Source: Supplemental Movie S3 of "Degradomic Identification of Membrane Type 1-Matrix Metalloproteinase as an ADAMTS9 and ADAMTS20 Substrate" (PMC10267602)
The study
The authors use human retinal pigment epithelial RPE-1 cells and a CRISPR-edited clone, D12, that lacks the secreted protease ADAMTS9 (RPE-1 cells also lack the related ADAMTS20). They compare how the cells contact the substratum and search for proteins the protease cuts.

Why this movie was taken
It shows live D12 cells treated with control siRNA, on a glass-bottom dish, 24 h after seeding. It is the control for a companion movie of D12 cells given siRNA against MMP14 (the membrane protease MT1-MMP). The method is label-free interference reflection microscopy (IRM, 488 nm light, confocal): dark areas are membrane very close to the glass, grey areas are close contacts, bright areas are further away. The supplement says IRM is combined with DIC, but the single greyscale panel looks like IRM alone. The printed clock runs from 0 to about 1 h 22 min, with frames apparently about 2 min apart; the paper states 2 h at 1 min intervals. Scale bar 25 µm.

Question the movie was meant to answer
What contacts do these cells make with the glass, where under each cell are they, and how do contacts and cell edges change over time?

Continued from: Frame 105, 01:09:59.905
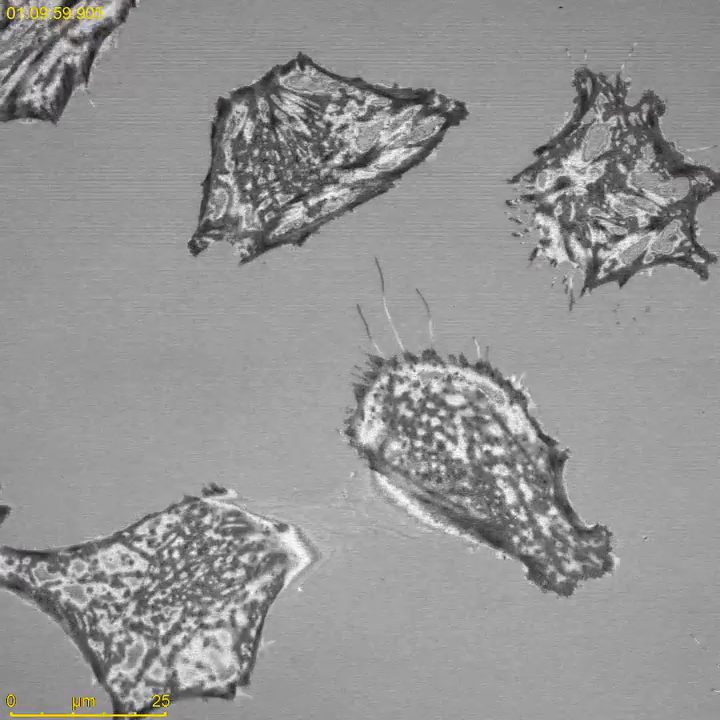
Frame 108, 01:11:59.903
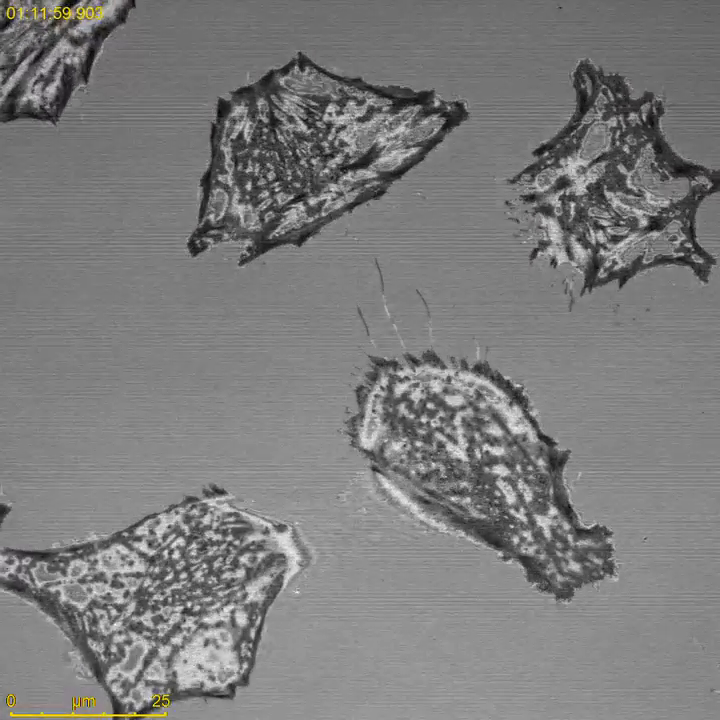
The cells mostly hold their contacts while testing their margins. The upper bridged cell's front gains about 0.5 µm, so its advance continues slowly and unevenly. At its rear, the short edge contacts persist, and the raised patch in the trailing corner lengthens into a narrower pocket whose centre turns grey inside a bright rim. Its area hardly changes, so the membrane there is probably arching higher rather than settling back onto the glass, and the suspected loosening continues without release.

The former partner draws its lifted facing corner inward by roughly 1 µm, with a dark fringe still outside the raised rim. Cortical tension in a poorly attached edge could do this. Pale, scalloped fringes appear along its bowed side margins, perhaps thin ruffles or small protrusions not yet held down by integrin adhesions.

The compact cell partly fills the notch beside its top corner, while its adjoining lobe narrows, so support shifts between neighbouring sites. Because this frame is dimmer and striped, fainter tethers and fragments do not establish detachment, and the former bridge remains unresolved.

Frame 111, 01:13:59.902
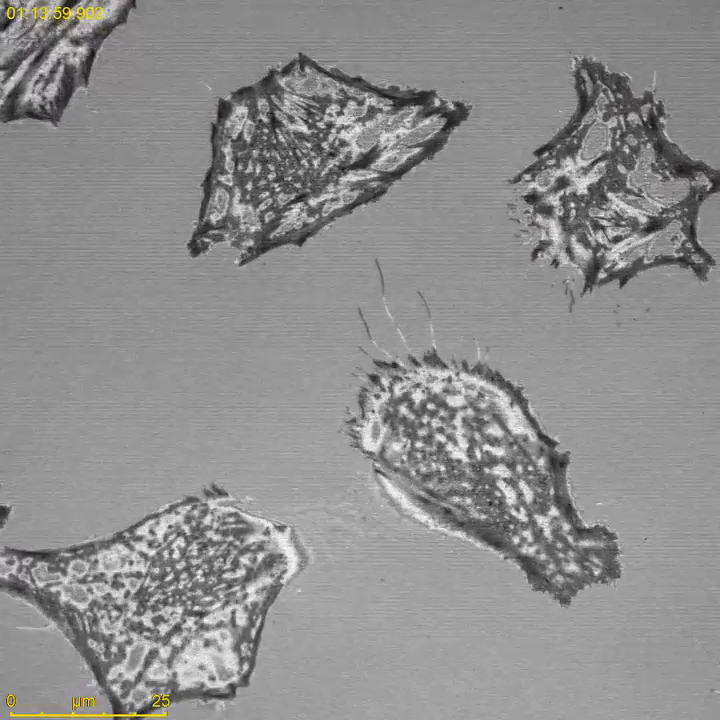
The upper bridged cell now advances at the front while its rear grip starts to loosen again. Its front lobe gains roughly 1 µm along its outer edge, keeping tightly apposed membrane up to the rim, so actin assembly and new integrin contacts probably continue there.

At the rear, the arc of short contacts breaks into separate points, mainly along the side nearest the partner. The margin draws in by up to about 1 µm, leaving fine spikes. The tethers make the pull visible: their outer ends stay stuck to the glass while their pale, lifted bases shift with the margin, as expected of retraction fibres under tension. The grey centre of the trailing-corner raised patch becomes sharper, suggesting that the membrane arches higher still just as the edge contacts beside it thin.

The partner largely loses its scalloped side fringes, consistent with transient ruffles that never adhered. The compact cell fills in close contact at its top corner, but keeps its abandoned lower-left fragments.

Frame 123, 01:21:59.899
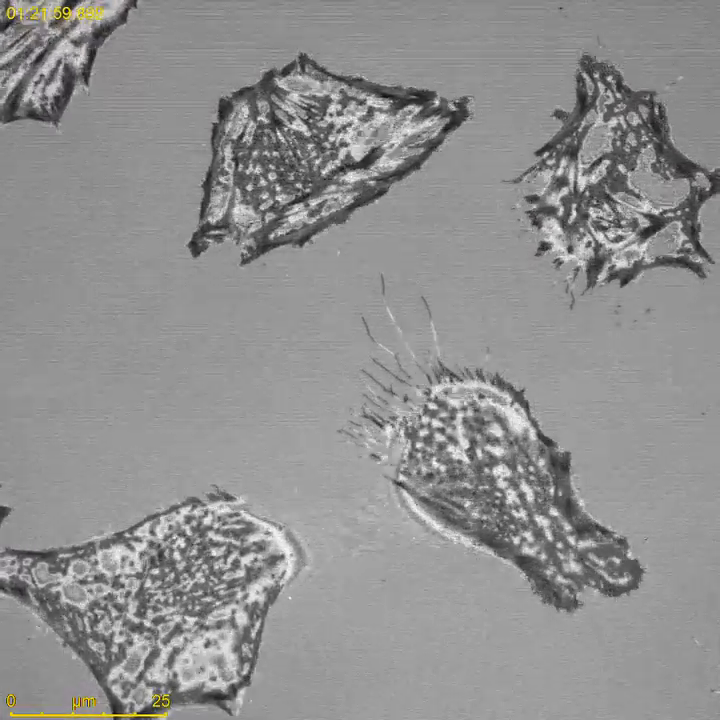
The upper bridged cell releases its rear a second time while its front advances. The margin starts thinning into spikes by about 1:16, then withdraws quickly by 1:18, most strongly at the corner nearest the partner. That corner's raised patch outlasts the first withdrawal as a thin lifted flap and is gone by 1:22, bringing the retreat there to roughly 6 µm. This supports reading the patch as early loosening. Dark streaks left on the glass are probably adhesion sites still tethered by retraction fibres.

The longest tether's outer end creeps about 2 µm toward the cell, so it was not as firmly stuck as I said: it is slipping or peeling under actomyosin pull.

The front gains about 3 µm at one lobe, but only about 1 µm at the other, reopening a cleft between them; protrusion is again local. The partner barely changes. The compact cell loses several lower-left fragments and pushes out a small new projection above that edge.

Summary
D12 cells grip the glass through integrin adhesions, probably pulled by actomyosin. Contact sites beneath them keep turning over while corners hold. Over the first 20 min most anchors stayed put, although lifted islands under the compact cell fused and reappeared within minutes. The upper bridged cell was already spreading away from its partner then: its far corner gained about 2.5-3 µm while the bridge was still broad. From about 24-32 min the bridge thinned. The cell's rear released suddenly at 38-40 min, withdrew further by 42 min and left slender tethers. The bridge faded from about 44 min, though I could not prove separation. By 60 min this cell had a broad front lobe and a rounded rear with short contacts, and it released its rear again from 1:16 to 1:22. Allowing for about 4.4 µm of shared drift, its front gained roughly 17-19 µm, at about 0.15 µm/min in the first 40 min and nearly 0.4 µm/min after 60 min. The compact cell extended some corners while abandoning its lower-left edge from 54 min. The partner's mesh opened into a large raised patch after about 48 min. The elongated cell largely kept its outline. Adhesion strength therefore seems to be set locally, and one cell turned this into directed movement.

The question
The movie answers this partly. The tightest contacts are dark streaks and bands at margins and corners. Cell bodies rest on a mesh of close and lifted membrane, or, in the compact cell at 0 and 18 min, on broad sheets around islands. The bridge and its flanks are lifted. Contacts under bodies change within minutes and corners can last for an hour, while edges spread slowly and release abruptly (42, 54-56 and 78 min). IRM shows closeness, not molecules, so calling streaks focal adhesions is inference. Varying brightness prevents exact heights or fair area comparisons, and some corners leave the view. With four main cells behaving differently, and neither parental nor MMP14-depleted cells here, it cannot show what ADAMTS9 or MMP14 does.

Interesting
1. Membrane lifted just inside the rear margin before both collapses (about 34-40 min and 1:06-1:18). Inner contacts may weaken before edge adhesions fail. The second patch stood for about 10 min, its centre greying, before the edge gave way. Confidence is moderate to low: two events in one cell. Test by combining IRM with paxillin imaging and traction force, with and without ROCK inhibition.

2. Retraction tethers kept dark outer ends and pale, lifted shafts from 48 to 82 min, and one end crept about 2.5 µm toward the cell in the last 8 min. Some matrix attachments may outlast the adhesion's link to the cell body. I am fairly sure of the geometry, less of the cause. Label integrin, fibronectin and membrane, and compare parental and MMP14-depleted cells.

3. The cell moved away from its former bridge. Its front was advancing before the bridge thinned and did not jump when the bridge faded, so migration stretching the bridge fits better than bridge loss starting the movement. Confidence is low from one pair. Cut bridges by laser and measure direction, and mark midbodies and cadherin to identify the link.

